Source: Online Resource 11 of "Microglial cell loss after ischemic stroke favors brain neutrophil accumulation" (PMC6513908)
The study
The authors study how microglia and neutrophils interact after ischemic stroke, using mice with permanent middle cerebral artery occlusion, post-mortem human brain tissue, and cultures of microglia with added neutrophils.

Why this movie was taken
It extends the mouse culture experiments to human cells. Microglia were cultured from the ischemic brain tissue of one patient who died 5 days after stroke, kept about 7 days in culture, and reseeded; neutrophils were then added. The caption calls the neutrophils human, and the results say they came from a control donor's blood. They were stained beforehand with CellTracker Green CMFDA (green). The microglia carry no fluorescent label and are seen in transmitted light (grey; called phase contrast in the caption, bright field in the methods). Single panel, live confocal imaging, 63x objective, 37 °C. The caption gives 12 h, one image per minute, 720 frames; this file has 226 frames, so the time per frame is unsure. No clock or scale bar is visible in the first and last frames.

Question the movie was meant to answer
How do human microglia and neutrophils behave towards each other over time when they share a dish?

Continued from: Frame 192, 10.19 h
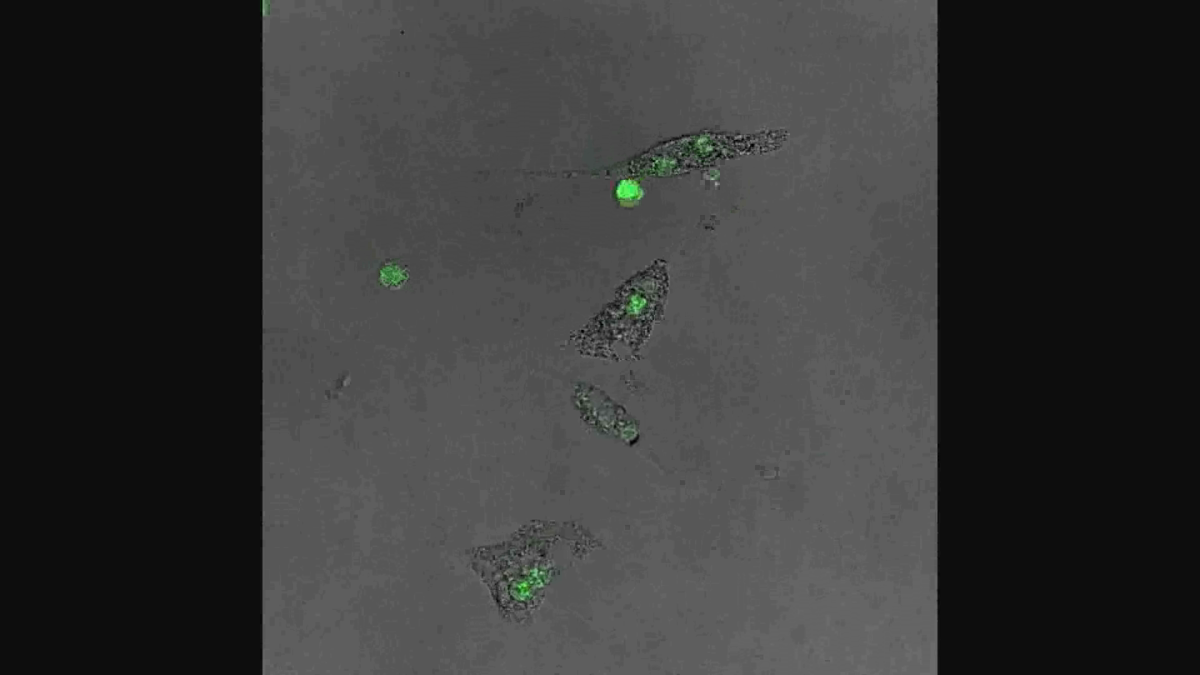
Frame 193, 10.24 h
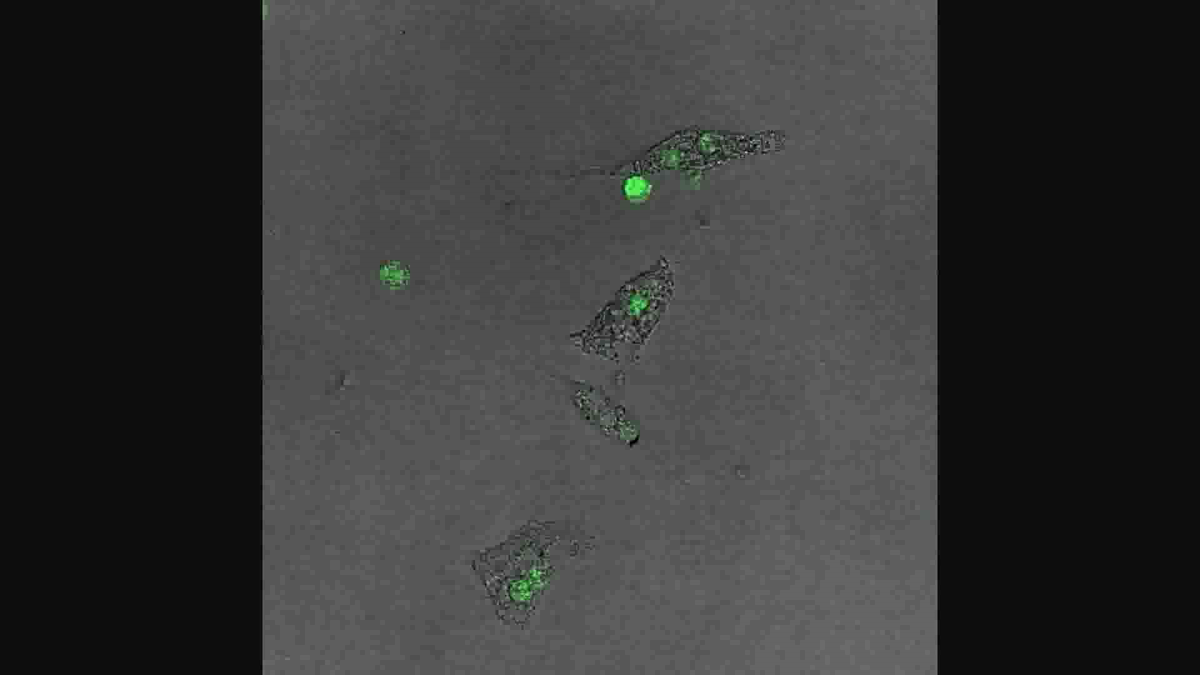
The uppermost microglia now touches the patchy, weakly labelled neutrophil, but has not enclosed it. Within minutes that neutrophil shifts about half a diameter along the margin and becomes a diffuse body pressed against it. A dying cell being gathered by a phagocyte is plausible, as is a weakly labelled living neutrophil crawling along it; the movement makes passive debris less likely, but no cup is resolved.

The bright neutrophil stays round, well labelled and outside, edging slightly toward the cell body, so its adhesion still has not become uptake. The microglia's two internal neutrophils move a little the same way and closer together as the cell body thickens, probably through contraction after its recent stretch, and they remain grainy.

The central and lowest microglia hold their bright cargo, and the spindle-shaped cell keeps its faintly labelled body, so no new clearance is visible. Its fine thread is no longer seen, but this coarser image could hide it.

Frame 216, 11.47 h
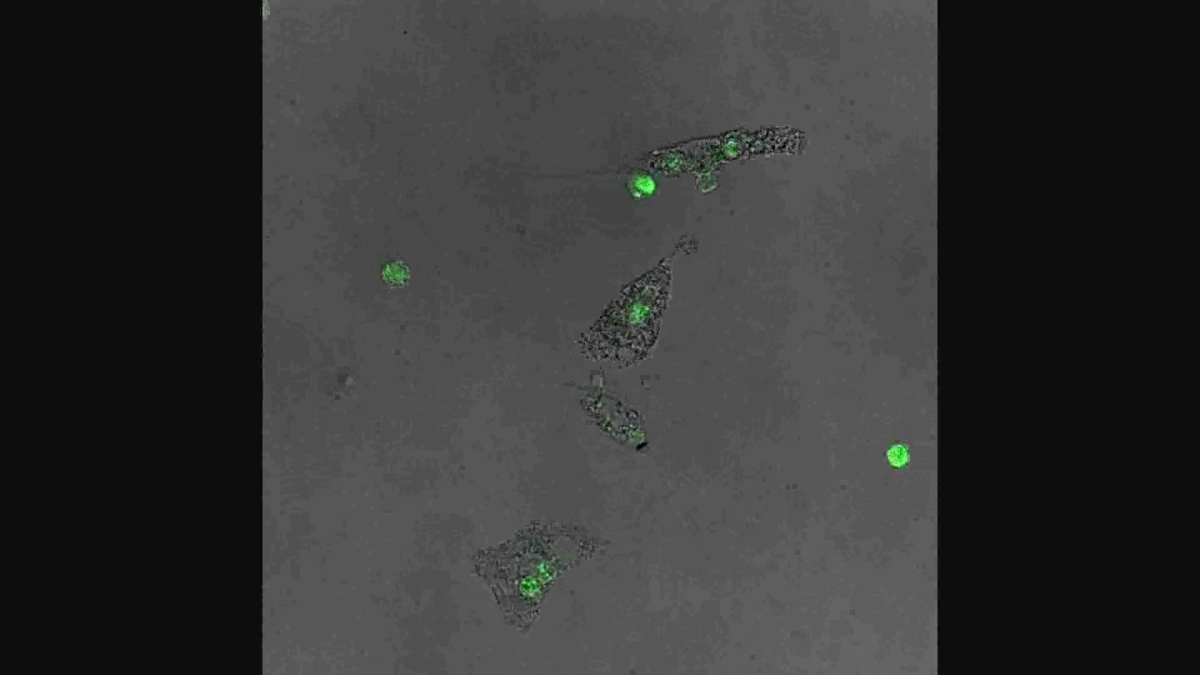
The central microglia has found a new target: it extends a fine process from its upper tip toward an unlabelled sphere, touches it by about 11.25 h and has a rounded body at its end by 11.47 h. The sphere also shifts toward the tip beforehand, so drift may have helped. If this is a cell remnant, the microglia is probably sampling it for engulfment, still carrying both meals. The first stays bright, while the second shrinks from a pale disc to a small, rimmed body, consistent with a phagosome condensing, though focus could contribute.

The weakly labelled neutrophil stays fixed to the uppermost microglia as a round, rimmed bulge. This stable attachment fits a dying cell being held better than one crawling, but it is not enclosed. The bright neutrophil moves outward along the trailing process, then returns to the cell body, still uneaten. The microglia stretches the opposite way and separates its two internal neutrophils.

The spindle-shaped microglia keeps its weakly labelled body at one end, no dimmer than before. The lowest microglia retains both neutrophils. A new neutrophil crawls or drifts into the field from about 11.04 h, still far from any microglia.

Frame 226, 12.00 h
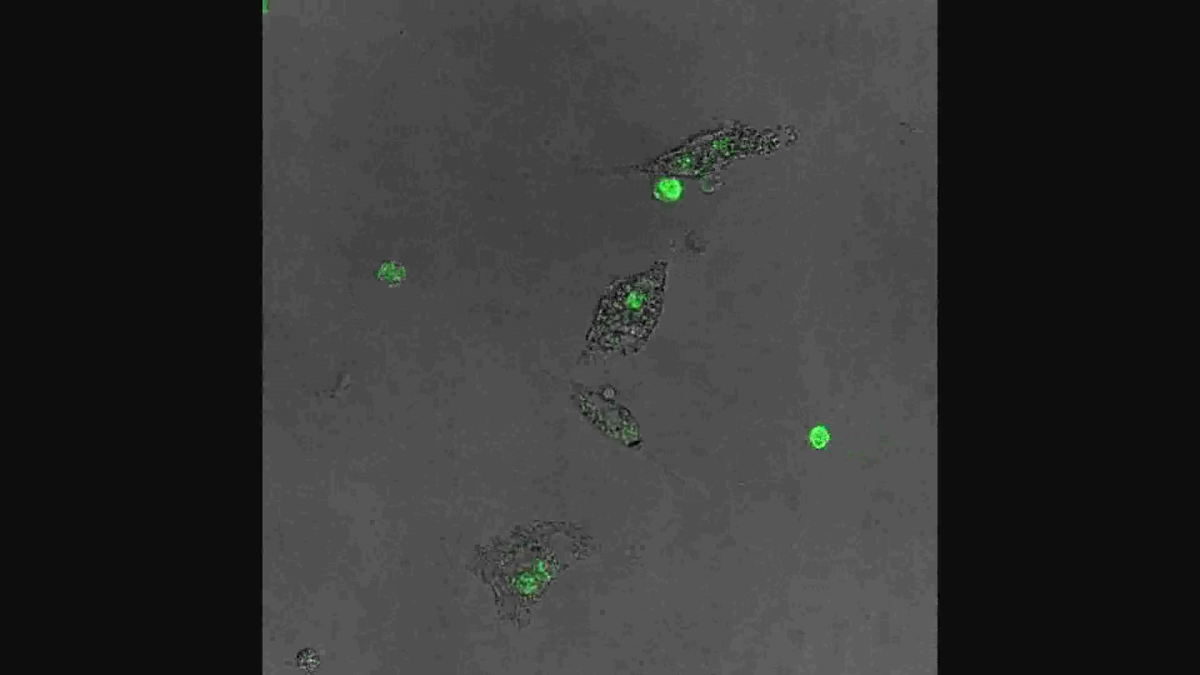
The central microglia has let its unlabelled target go. Its tip stays on the sphere until about 11.73 h, then draws back, leaving the sphere outside by 11.84 h, so I was too quick to favour sampling for engulfment; the contact led to no uptake. The cell narrows with its first labelled meal still compact inside.

The uppermost microglia spreads its leading end by 11.57–11.63 h, pulls it in by 11.89 h, then pushes out a narrower tip. As the body contracts, its two internal neutrophils draw closer together. The bright neutrophil edges along the margin toward the weakly labelled one, but both remain outside after prolonged contact.

The newly arrived neutrophil moves about three diameters inward while staying round, so crawling and drift both remain possible. A grainy, almost unlabelled cell also enters beyond the lowest microglia, perhaps a neutrophil that has lost its dye.

At the end, three microglia retain clear CellTracker-labelled cargo and the spindle-shaped cell keeps a small, weakly labelled body that is no fainter than hours ago. The isolated neutrophil that never met a microglia is now small and grainy, with less than half its early label, so grainy texture and fading alone do not prove digestion. Uptake seems selective and final clearance slow, although this view cannot prove enclosure.

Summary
Human microglia act here as slow, mobile phagocytes: they extend processes, touch neutrophils, draw some in, and carry them while still probing. The spindle-shaped microglia moved its body along an existing thread to a neutrophil by 1.55 h and appeared to take it up at about 2 h, when the neutrophil lost two thirds of its label within about 20 minutes. The central microglia took in a neutrophil at its tip by 2.08 h and a second, poorly labelled one by about 4.75 h, which became a pale disc that stayed beside the first. The uppermost microglia held two by 6.24 h, and the lowest had two by 7.63 h. Enclosed neutrophils became smaller or grainier and travelled with their hosts, which fits phagosomes. Their label fell mostly during uptake or the first hours after it: the central cell's first meal lost about 60% by 4.7 h, then stayed level. Final clearance was slow: all four microglia still held CellTracker-labelled cargo at 12.00 h, the spindle-shaped cell only a small, weak body. Contact often failed to become uptake. One bright neutrophil stayed on and around the uppermost microglia for hours, crawled along it, repeatedly left focus, and remained outside at the end. These times assume the captioned 12 h duration.

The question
Partly answered. Microglia approach, contact and probably engulf neutrophils, while neutrophils may adhere, crawl over them or leave. The best evidence comes from comparing 0.00 h, when nearly all the cells were separate, with 6.24 and 7.68 h, when labelled neutrophils lie within three microglia. At 9.55 and 12.00 h the cargo persists, supporting retention with slow breakdown. The bright neutrophil outside at 12.00 h shows that contact alone is insufficient. A single view cannot prove enclosure. Late fading and graininess are weak evidence of digestion, because an isolated neutrophil that no microglia touched also turned grainy and lost more than half its label, mostly after 8 h. Four microglia from one patient, given another person's neutrophils, cannot show how general this is. The movie does not test attraction, neutrophil viability or any effect on brain tissue.

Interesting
1. The uppermost microglia kept two neutrophils but never took in a bright, motile third despite hours of contact. It may be near capacity, as zebrafish microglia bloated with undigested neurons engulf fewer (PMC9674339), or the living neutrophil may resist uptake through CD47, which protects viable cells from macrophages (PMC9947010). Non-uptake is fairly certain, the cause is not. Viability dyes, CD47 blockade and varied neutrophil numbers would test this.

2. Label loss was uneven even within one microglia: in the central cell the first meal stayed bright for about ten hours, while the second was almost emptied within minutes of uptake, as was most of the spindle-shaped cell's. The state of the neutrophil when engulfed, such as leaky or dying, may therefore matter more than differences between microglia. I am fairly sure of the difference, not of its cause. A membrane-impermeant DNA dye, a pH-sensitive neutrophil dye, lysosomal markers and z-stacks would help.

3. A free neutrophil abruptly became patchy by 6.72 h, later attached to the uppermost microglia, and was still not enclosed at 12.00 h. If it was dying, recognition and binding may be separate from engulfment here. Death is only a guess. Annexin V, a membrane-impermeant DNA dye and markers of DNA traps would distinguish apoptosis, lysis and trap release.

